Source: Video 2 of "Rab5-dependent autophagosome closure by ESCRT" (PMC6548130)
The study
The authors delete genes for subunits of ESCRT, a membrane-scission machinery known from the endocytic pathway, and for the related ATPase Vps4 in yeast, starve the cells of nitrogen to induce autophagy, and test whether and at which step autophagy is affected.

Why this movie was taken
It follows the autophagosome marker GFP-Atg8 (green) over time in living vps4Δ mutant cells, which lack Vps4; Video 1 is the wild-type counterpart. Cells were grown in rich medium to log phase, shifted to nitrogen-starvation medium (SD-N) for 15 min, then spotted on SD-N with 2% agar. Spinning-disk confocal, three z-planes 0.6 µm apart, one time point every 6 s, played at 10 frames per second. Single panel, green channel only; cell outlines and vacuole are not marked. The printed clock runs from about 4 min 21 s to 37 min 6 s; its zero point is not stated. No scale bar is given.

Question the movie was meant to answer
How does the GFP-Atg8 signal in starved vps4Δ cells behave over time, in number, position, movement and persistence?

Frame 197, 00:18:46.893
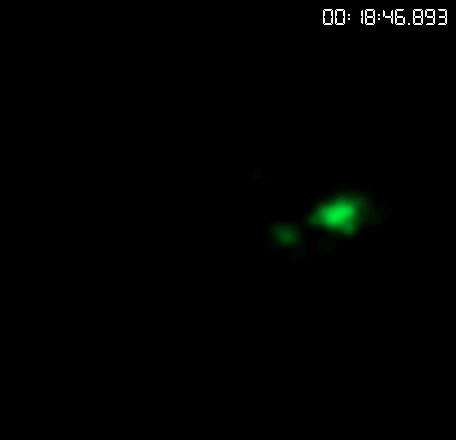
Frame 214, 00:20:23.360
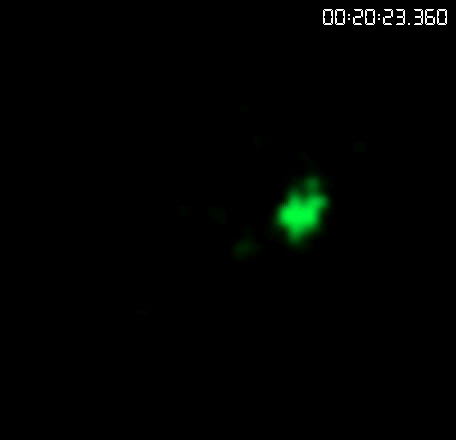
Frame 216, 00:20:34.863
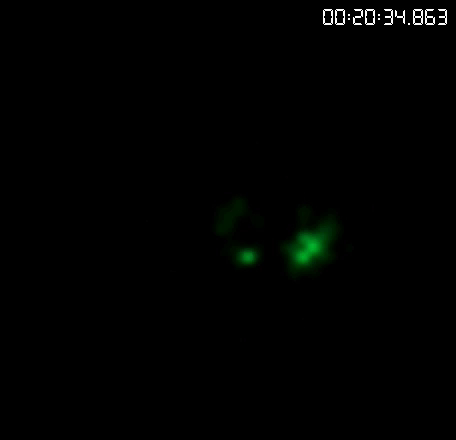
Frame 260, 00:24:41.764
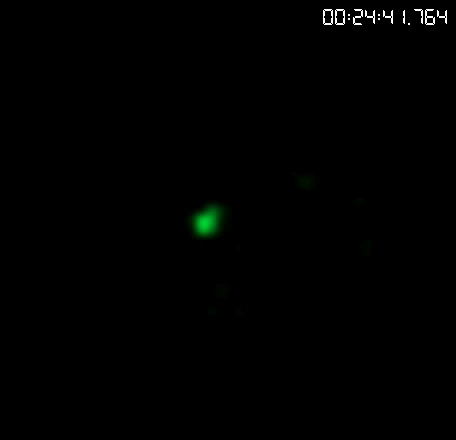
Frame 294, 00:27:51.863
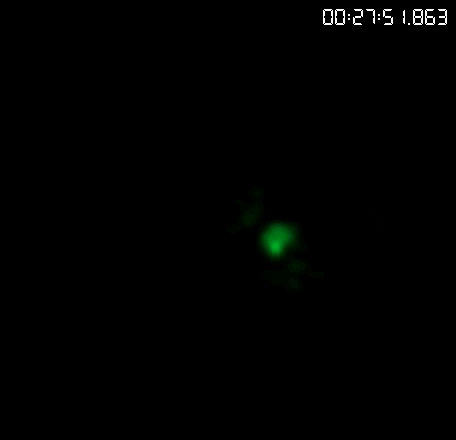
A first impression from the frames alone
A small Atg8 dot seems to grow into a strong body over about four minutes while the older clusters remain, a candidate new phagophore forming in the mutant. The frames show a faint spot at 20:23 and a small sharp dot near the same place at 20:34. A larger dot follows at 22:16, an elongated body at 23:12 and a compact bright body at 24:42, which has a tail at 25:04 and is a strong bent body by 26:01. Most brightness gains in this movie take about 6 s and look like focus changes, whereas this one is gradual across widely spaced frames. A few minutes is the known time scale of phagophore growth in wild-type yeast. If it is one structure, initiation continues in vps4Δ cells that still hold uncleared Atg8 membranes. That would explain why group number rises by accumulation. The dot shifts, dips and is interrupted, so its identity across the interval is inferred.

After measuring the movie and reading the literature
Apparent growing Atg8 dot: flicker not excluded
In one starved yeast cell lacking Vps4, a glowing dot that seemed in widely spaced stills to grow steadily actually flickers strongly from picture to picture, and a brighter body lay on the same side minutes earlier, so this movie cannot show that a new autophagy structure was born.

What cannot be tested comes first: the file has no separate focal planes, no marker of new membrane and only one vps4Δ cell. Whether this dot is a newborn phagophore therefore cannot be settled here.

Cells lacking Vps4 form autophagosomes but do not close them, and Atg8-coated membranes pile up by the vacuole. The first reader saw one small dot grow from 20:23 to 26:01. At the chosen stills that is how it looks: 50, 253, 281, 228, 845, 462, 853 flux units. Taken frame by frame the rise is not gradual. The dot falls below threshold or is lost in 21 of 61 frames (faint signal remains in 10 of these), and after frame 232 it changes at least two-fold in 21 of 44 six-second steps, or 16 of 44 in a fixed region. Examples are 253 to 9 within two frames at 216-218 and 237, 23, 480 at 245-247. The feature said to set this dot apart from focus changes is absent.

Nor is it clearly new. A body of about 400-1270 units was present at 167-184, lay left of the main cluster at 181-184, and dropped from 723 to 48 in one step. It was steady before and flickering after (1 of 17, then 5 of 5 listed two-fold steps), and its median flux, 715, exceeds that of the grown dot, 474. I could not track it through to the later dot.

Several results speak against my reading. A slow left-side rise remains (p = 0.007). The dot is steady at 259-266. Its changes do not match those of the other bodies step by step, and no shared motion was found. Most important, WT rises in Video 1 are as jumpy when equally dim (10 of 17 and 6 of 14 two-fold steps), so flicker does not rule out early growth. I withdrew the contrary argument.

On balance, existing bodies moving in depth are likeliest (about 60%, inferred), with other bodies entering or a new phagophore at about 20% each. The authors already say that additional puncta appear and move independently in this movie and that clusters depend on Atg1. Figures 2, 3, 6, 8, S2 and S3 contain no kinetics of this strain. The nearest paper is the source itself. Seen: a flickering, on average brightening signal in one cell. Untested: birth, growth and identity. Interest is low.

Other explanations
1. New phagophore forming and growing, about 20%. For: slow trend; steady body at 259-266; WT rises also start jumpy; minutes is a plausible time scale (established knowledge); the legend says additional puncta appear. Against: no continuous track, earlier body of equal or higher flux, flat from 258 on (rho 0.09), no marker of new membrane.
2. Different bodies entering the left side, about 20%. For: right body of 1607 at frame 255 is gone at 256 when a left body is seen; two left satellites at 207-216; the rest dims as the left rises. Against: no crossing is resolved at 6 s.
3. Noise or compression alone: rejected for the bright frames (259-266: flux 445-845), possible for the faintest spots (214-215, peak 31-32).
4. Whole-field focus or lamp flicker: not sufficient (rho -0.11 between left and rest).
5. Splice or missing time: printed clock runs on without a jump in the frames viewed.

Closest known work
PMC6548130 (source, opened): nearest. Same cell; states that additional puncta appear and that APs accumulate after formation. What is left over is only an unproven growth curve for one dot.
PMC5626503 (opened, passages): vps21Δ AP clusters keep Atg11 with Atg8; cites earlier time-lapse of individually moving APs; no growth curve in passages read.
PMC9562215 (opened, passages): vps21Δ time-lapse at 1 min of clusters entering the vacuole; start of new phagophores not tracked in passages read.
PMC10607680 (opened, passages): snf7Δ accumulation, said to resemble vps4Δ; no single-dot kinetics in passages read.
PMC12013414 (abstract from search only, not opened): mammalian VPS37A depletion to study phagophore formation and expansion; different organism.
PMC8693860 (opened; search terms gave no match).

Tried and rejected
Withdrawn from my first draft: the argument that real WT ramps are far smoother than the dot. It holds only for brighter signal; segmented WT signal at median flux 242 and 525 has steps of 1.33 and 0.92 log2, as jumpy as the dot. Also withdrawn: that the dot truly vanishes; faint signal is found in 10 of 21 sub-threshold frames.
Whole-frame flicker as sole cause: rejected (rho -0.11). Shared rigid motion: not found (n = 27; x -0.08, y 0.06). Pure chance drift: AR(1) p = 0.007, so the trend is kept. Dot saturation: never clipped. Segmentation artefact: fixed region still gives 16 of 44 two-fold steps. Growth in the late stretch: rho 0.25, p = 0.20 for 256-276. Detection check: the same measures find sustained WT rises (Video 1: rho 0.87 and 0.73).

